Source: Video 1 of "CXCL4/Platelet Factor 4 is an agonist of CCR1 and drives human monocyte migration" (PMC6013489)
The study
The authors test how human monocytic cells respond to the chemokine CXCL4 (Platelet Factor 4) and which receptor is involved, using filter-based migration assays and direct imaging in a TAXIScan device.

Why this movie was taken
It belongs to a set comparing cells given CCL2, CXCL4 or no stimulus. The supplement lists Video 1 as THP-1 cells (human monocytic line) with CCL2, but the label in the frames names CXCL4, so the stimulus is taken as CXCL4. The cells are most probably THP-1; freshly isolated human monocytes, filmed the same way, cannot be excluded. Single panel, greyscale camera images, no fluorescent marker described. Cells are lined up at one end of a microchannel 5 µm deep (here the top edge appears to be the loading side); chemokine (1 µl of 20 µM CXCL4) is added at the other end, 260 µm away. Kept at 37 °C, one image per minute; printed clock runs from 0 to 1 h 59 min. Scale bar 100 µm.

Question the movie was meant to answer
How do the cells behave over two hours when CXCL4 is supplied from the opposite end of the channel, in shape, movement and direction?

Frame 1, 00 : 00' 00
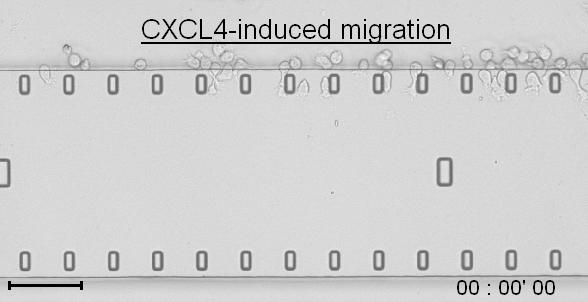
These are monocytic cells, most probably THP-1, waiting at one end of a channel only 5 µm deep, with CXCL4 supplied from the far end. Platelets release CXCL4 from their granules, and it binds glycosaminoglycans strongly; which receptor monocytes use to sense it is what the study asks. In general, chemokine receptors on leukocytes signal through G proteins to drive actin assembly at the side facing more ligand, while myosin contraction pulls up the rear. The experiment tests whether CXCL4 can polarise these cells and guide them across 260 µm.

The population is already mixed at clock zero. Many cells outside the channel are still round, roughly 15–20 µm wide, with no obvious front. Others have squeezed under the edge and must be flattened by the low ceiling; several keep a rounded body near the entrance and push a thin, frayed protrusion inward, as an actin-driven leading edge would. The rest of the channel is empty of cells, so no crossing has begun.

This early polarity points toward the source, but it is not yet proof of chemotaxis. Loading may have drawn cells in, open space lies only ahead, and the gradient may have begun forming before the clock started.

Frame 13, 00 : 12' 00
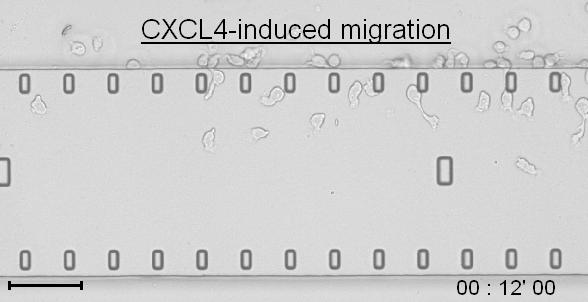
The cells now crawl as individuals into the channel, changing from anchored protrusion to whole-body migration. About fifteen are inside, and the leader has reached roughly mid-channel. It covered about 10 µm per minute until minute 8, then slowed and turned sideways. That pace is typical of fast, weakly adherent amoeboid crawling in leukocytes. The freest cells are compact, often with a ragged front and tapered rear, as expected if actin polymerises ahead and myosin contracts behind.

Slower cells show where movement stalls. One near the entrance posts keeps a rounded body behind a thin neck and splayed front, with both ends advancing only about 3 µm per minute. Its bulky body, probably including the nucleus, may resist squeezing under the low ceiling, or its rear may adhere.

Net movement is toward CXCL4, but another forward cell travels diagonally, so steering is loose. Biased chemotaxis fits, yet stimulated random motility into empty space remains possible without the unstimulated comparison. Many cells outside remain rounded.

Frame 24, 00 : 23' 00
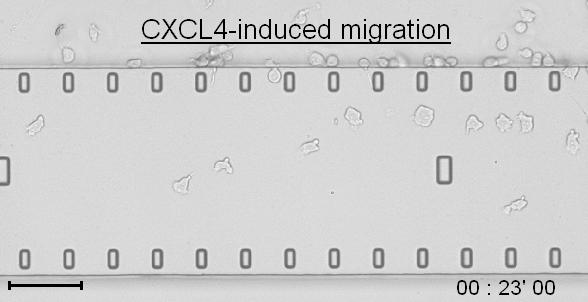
The cells that got inside keep crawling toward the CXCL4 end, but slowly and unevenly, while at least two reverse. The leader is now about two-thirds across at roughly 5 µm per minute. Two others made about 6 µm per minute, drifting sideways almost as much as forward, and most trail at 2–3 µm per minute. Many cells put out several ragged corners, probably competing actin fronts that cost persistence.

The stretched, necked cell stopped advancing its front while its body caught up, until by minute 23 it was one broad, rounded cell. That fits a body dragged in by rear contraction, with front extension and rear retraction out of step.

Near the entrance, one cell curled into a U, sent its new front back toward the loading side and is leaving; another withdrew outside, leaving a thin tail. With few new entrants, the number inside has not grown. CXCL4 therefore does not impose strict direction here, perhaps because the gradient is shallow near the entrance or neighbouring cells hold them.

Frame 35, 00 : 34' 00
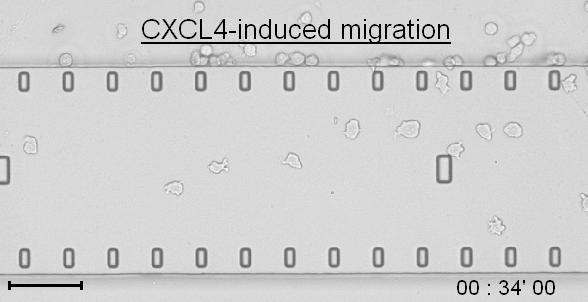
The cells' crawling toward the CXCL4 end stops almost in step, giving way to shape change with little displacement. Their mean forward speed holds near 3 µm per minute until about minute 28, then drops to about 0.3 µm per minute by minutes 31–34, in cells lying anywhere from about 80 to 215 µm into the channel. A stall shared across such depths suggests something that changes in time rather than a local obstacle. The leader advanced about 5 µm per minute until minute 30, then stayed put and became a star of short spikes. Two cells near mid-channel had stopped a few minutes earlier, yet kept remodelling their edges. Actin protrusion therefore continues, but probably no single front wins long enough to pull the cell along.

Before the stall, one cell at the side of the field went nearly straight toward the source at about 11–12 µm per minute, then slowed to about 4 and is slipping out of view. Nearly all others inside drifted sideways in one shared direction, a shift that began around minute 19. This suggests a tilted gradient or slow flow rather than purely independent wandering. One drifting cell met a pillar.

The cell that had turned back at the entrance withdrew by minute 27, while a new cell squeezed in elsewhere, so recruitment is a trickle. This device is reported to hold a stable gradient (PMC5374612), but CXCL4 could still bind surfaces or desensitise its receptor; these frames cannot separate the two.

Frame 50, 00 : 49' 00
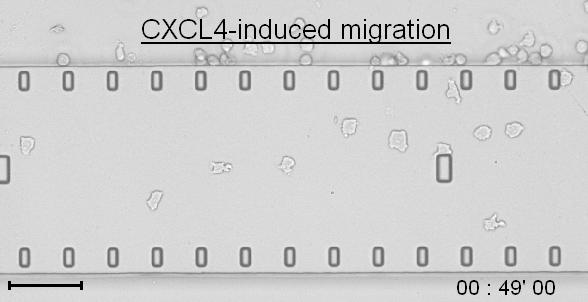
The cells in the channel have mostly stopped migrating while staying active at their edges, so the failure is in persistence or steering rather than in the protrusion machinery. Six or more of the dozen inside end within about 5 µm of where they were at minute 34. The leader keeps reshaping its star-like spikes on the spot, and two neighbours near the entrance half alternate between round and cornered outlines. Probably actin fronts form and collapse before adhesion and rear contraction can turn them into travel.

Movement survives in a few cells. One stretched out and crawled about 4 µm per minute until about minute 41, more sideways than forward, then shortened and slowed. The largest cell sent a narrow process toward the source at minute 42, absorbed it, and gained only about 20 µm overall. An entrance cell advanced, then reached sideways and partly retreated. The fast cell at the side of the field slipped out of view by about minute 40, so its later path is unknown.

Nearly every cell kept edging in the same sideways direction until about minute 40, mostly at under 1 µm per minute; the shared shift then faded. Whatever caused it, a tilted gradient or slow flow, therefore outlasted the forward stall by about ten minutes. No new cell has entered, so recruitment has paused; fading or uniform CXCL4 and desensitised receptors both remain possible.

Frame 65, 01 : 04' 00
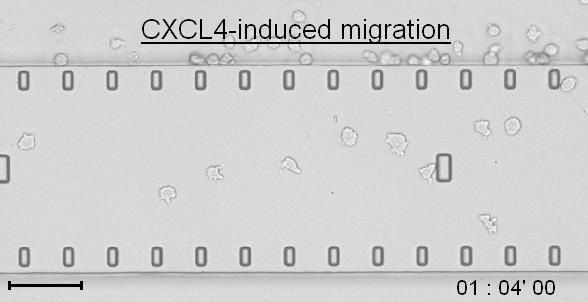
The population has settled into shape change with almost no net progress toward CXCL4, and one cell has given up its position altogether. The stretched entrance cell moved back toward the loading side, crossed the edge at about minute 54 and was outside by minute 56. No new cell replaced it, leaving about eleven inside.

The motor can still run. Around minute 54 three cells near and beyond mid-channel were elongated, as if one front had briefly won, but two were compact and ragged again by about minute 59. One of these shifted roughly 20 µm, mostly sideways and slightly away from the source. Polarity therefore forms but is neither maintained nor well aimed.

The best forward movement came from the cell at the pillar, which slid around its corner and along its side at about 3 µm per minute, probably partly guided by contact. Another gained about 15 µm. The leader stayed in place. A weak or flattened gradient fits this behaviour; desensitisation remains possible.

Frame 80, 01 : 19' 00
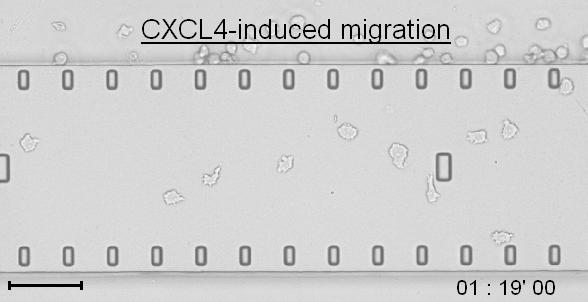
The cells recover a slow bias toward CXCL4, carried by a minority, so guidance has not wholly failed. The mean forward speed rises to about 0.8 µm per minute between minutes 64 and 73, then fades again to about 0.1–0.3. Of the eleven cells still inside, four gained roughly 12–25 µm toward the source, while most others stayed within about 8 µm and one edged slightly back. Cells that had stalled for half an hour, the leader among them, move forward again, so their responsiveness was not permanently lost.

The cell at the pillar slid along its wall at 2–3 µm per minute until about minute 72. It then stretched out, a broad front beyond the corner and a thin rear beside the pillar, and nearly stopped. Its rear probably releases too slowly. The cell nearest the source crept diagonally to the exit posts. The largest cell rounded up around minutes 72–76, then extended a new process toward the source.

All four advancing cells share one half of the field, so some local gradient may remain there, though chance is possible. Elsewhere, edges keep remodelling without travel. No new cell entered.

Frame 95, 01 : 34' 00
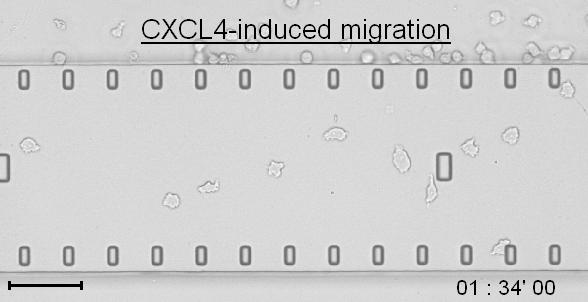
The cells keep a weak forward bias, now mostly as slow creep. All eleven inside finish level with or slightly nearer the CXCL4 end, averaging roughly half a micrometre per minute. Only three gained about 15 µm, including the cell nearest the source, which has worked its way alongside an exit post. One of the three lies in the half that lagged before, which weakens my suggestion of a gradient surviving on one side only.

Polarity still comes in short bouts. One mid-channel cell stretched out around minutes 86–89, then contracted into a small star, having moved more sideways than forward. Its neighbour elongated at minutes 82–84 and also shifted mainly sideways. Rear contraction therefore still follows extension, but the front is probably poorly aimed.

The pillar cell barely moved. Its broad front narrowed to a point, while the end beside the pillar thinned, shortened to a blunt stub around minutes 87–92, then thinned again. That end is being remodelled rather than simply stuck, so slow rear release alone does not explain why the cell has stopped. No cell entered. A shallow remaining gradient or partial desensitisation would both fit.

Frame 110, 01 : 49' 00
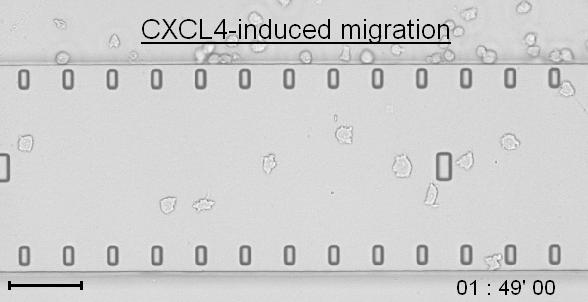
The cells keep creeping toward CXCL4 at the same weak average, about half a micrometre per minute, without recovering fast migration. Three carry most of it, gaining roughly 17–23 µm each, and they lie in both halves of the field, so a gradient surviving on only one side is now unlikely.

One of them shows a bout that is aimed well: it pulled into a necked shape pointing at the source, advanced about 2 µm per minute until 1 h 44 min, then stopped and stretched sideways. The cell nearest the source left its post and approached the exit edge but has not crossed. Another cell spent its bout moving sideways before rounding up by 1 h 46 min, and a mid-channel cell slipped slightly back.

The pillar cell went through a full cycle. It pulled in its pillar-side process by 1 h 37 min and became a compact triangle, then grew a new thin process back toward the pillar by about 1 h 44 min while its body edged about 10 µm toward the source, and shortened again by 1 h 49 min. This end therefore both retracts and protrudes, so it probably competes with the front instead of merely releasing slowly. Steering seems occasional rather than absent, probably because the directional signal is weak or poorly sensed. No cell entered.

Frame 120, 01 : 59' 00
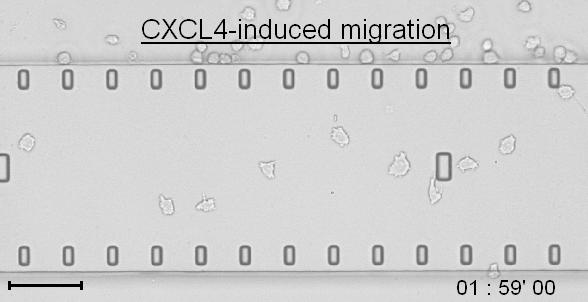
The cell nearest the CXCL4 end is the only one seen to begin leaving the channel, so full crossing is possible but rare and slow. It pushed a thin protrusion past the exit edge at about 1 h 51 min and straddled the edge by about 1 h 53 min. It narrowed at 1 h 56 min and had roughly half its outline outside by 1 h 59 min, with the rest still under the low ceiling.

The other ten cells remodel their edges almost in place. The forward average has dropped to roughly 0.2 µm per minute, with shifts mostly below 8 µm. The cell beside the pillar elongates sideways and bends without travelling, so polarity still forms but is not turned into directed movement.

The pillar cell again extends a thin process back to the pillar from about 1 h 52 min, and its body then shifts slightly that way. This supports two competing ends, one of which temporarily wins against the gradient.

Over two hours, early forward crawling gave way to weakly guided creep, without sustained new entry. In the unstimulated film of similar cells, those already inside went no deeper than about 70 µm and all had left by about minute 57. Staying in and crossing therefore probably depend on CXCL4. Why the advance faded is still open; a weakening gradient or desensitisation remains plausible.

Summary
Monocytic cells, most probably THP-1, squeeze into a 5 µm gap and crawl as individuals, presumably by actin protrusion ahead and myosin contraction behind. At minute 0 many already push protrusions under the edge while others stay round outside. By minute 12 about fifteen are inside, the leader having reached mid-channel at roughly 10 µm per minute. By minute 23 it is two-thirds across, but most cells trail at 2–3 µm per minute, put out competing corners, and some reverse. At about minute 28–31 forward movement stalls almost together in cells at very different depths, and edge remodelling with short bouts of elongation takes over; entry stops and one cell leaves by minute 56. Eleven cells remain. From about 1 h 04 min they creep toward CXCL4 in bursts, averaging about half a micrometre per minute through 1 h 49 min, then more slowly. One cell straddles the exit edge from about 1 h 53 min; the others are still in the channel. Protrusion thus outlasts directed migration, perhaps because the gradient changes or receptors desensitise.

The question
The movie answers the question partly. Cells supplied with CXCL4 polarise and move in toward it (minutes 0–30), then become ragged, multi-fronted and slow (minutes 30–64), keeping only a weak forward bias (1 h 04 min to 1 h 49 min). Steering is loose throughout, with sideways travel and reversals. Only one cell is seen to reach the exit edge; a fast one left the view by about minute 40. The paper's unstimulated film of similar cells helps: about eight are inside near the entrance at the start, but none goes deeper than about 70 µm, all have left by about minute 57, and none returns. Early entry therefore need not require CXCL4, but deep, lasting advance probably does. This rests on one field each, with unequal starting crowds, and the gradient is not visible. The receptor is not tested here. The round cells, 15–19 µm wide, match that unstimulated film and are clearly larger than those in the paper's other CXCL4 film, presumably the fresh monocytes, which supports THP-1 without proving it.

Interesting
First, cells stall at about minute 30 wherever they are, yet edges stay active for the remaining hour and a half. A change in the gradient or in receptor responsiveness fits better than a local obstacle. The device is reported to hold a stable gradient (PMC5374612), though CXCL4 might behave differently because it binds surfaces. I am confident of the behaviour, not the cause. Imaging F-actin and myosin, renewing the gradient, or changing the surface coating would help.

Second, nearly all cells inside moved sideways in the same direction between about minutes 19 and 40, and not consistently later. A tilted gradient or slow flow could do this. I am fairly sure of the shared shift, unsure of its source. Tracer beads would reveal flow; a fluorescent dye of similar size would approximate the gradient, though not CXCL4's surface binding.

Third, entry is almost confined to the first half hour, mostly its first minutes, while many cells wait at the edge. They could be a less responsive subset, be desensitised, or lack a gradient there. Confidence in any one is low. Adding fresh cells late, or sorting entrants from non-entrants and retesting them, would separate these.

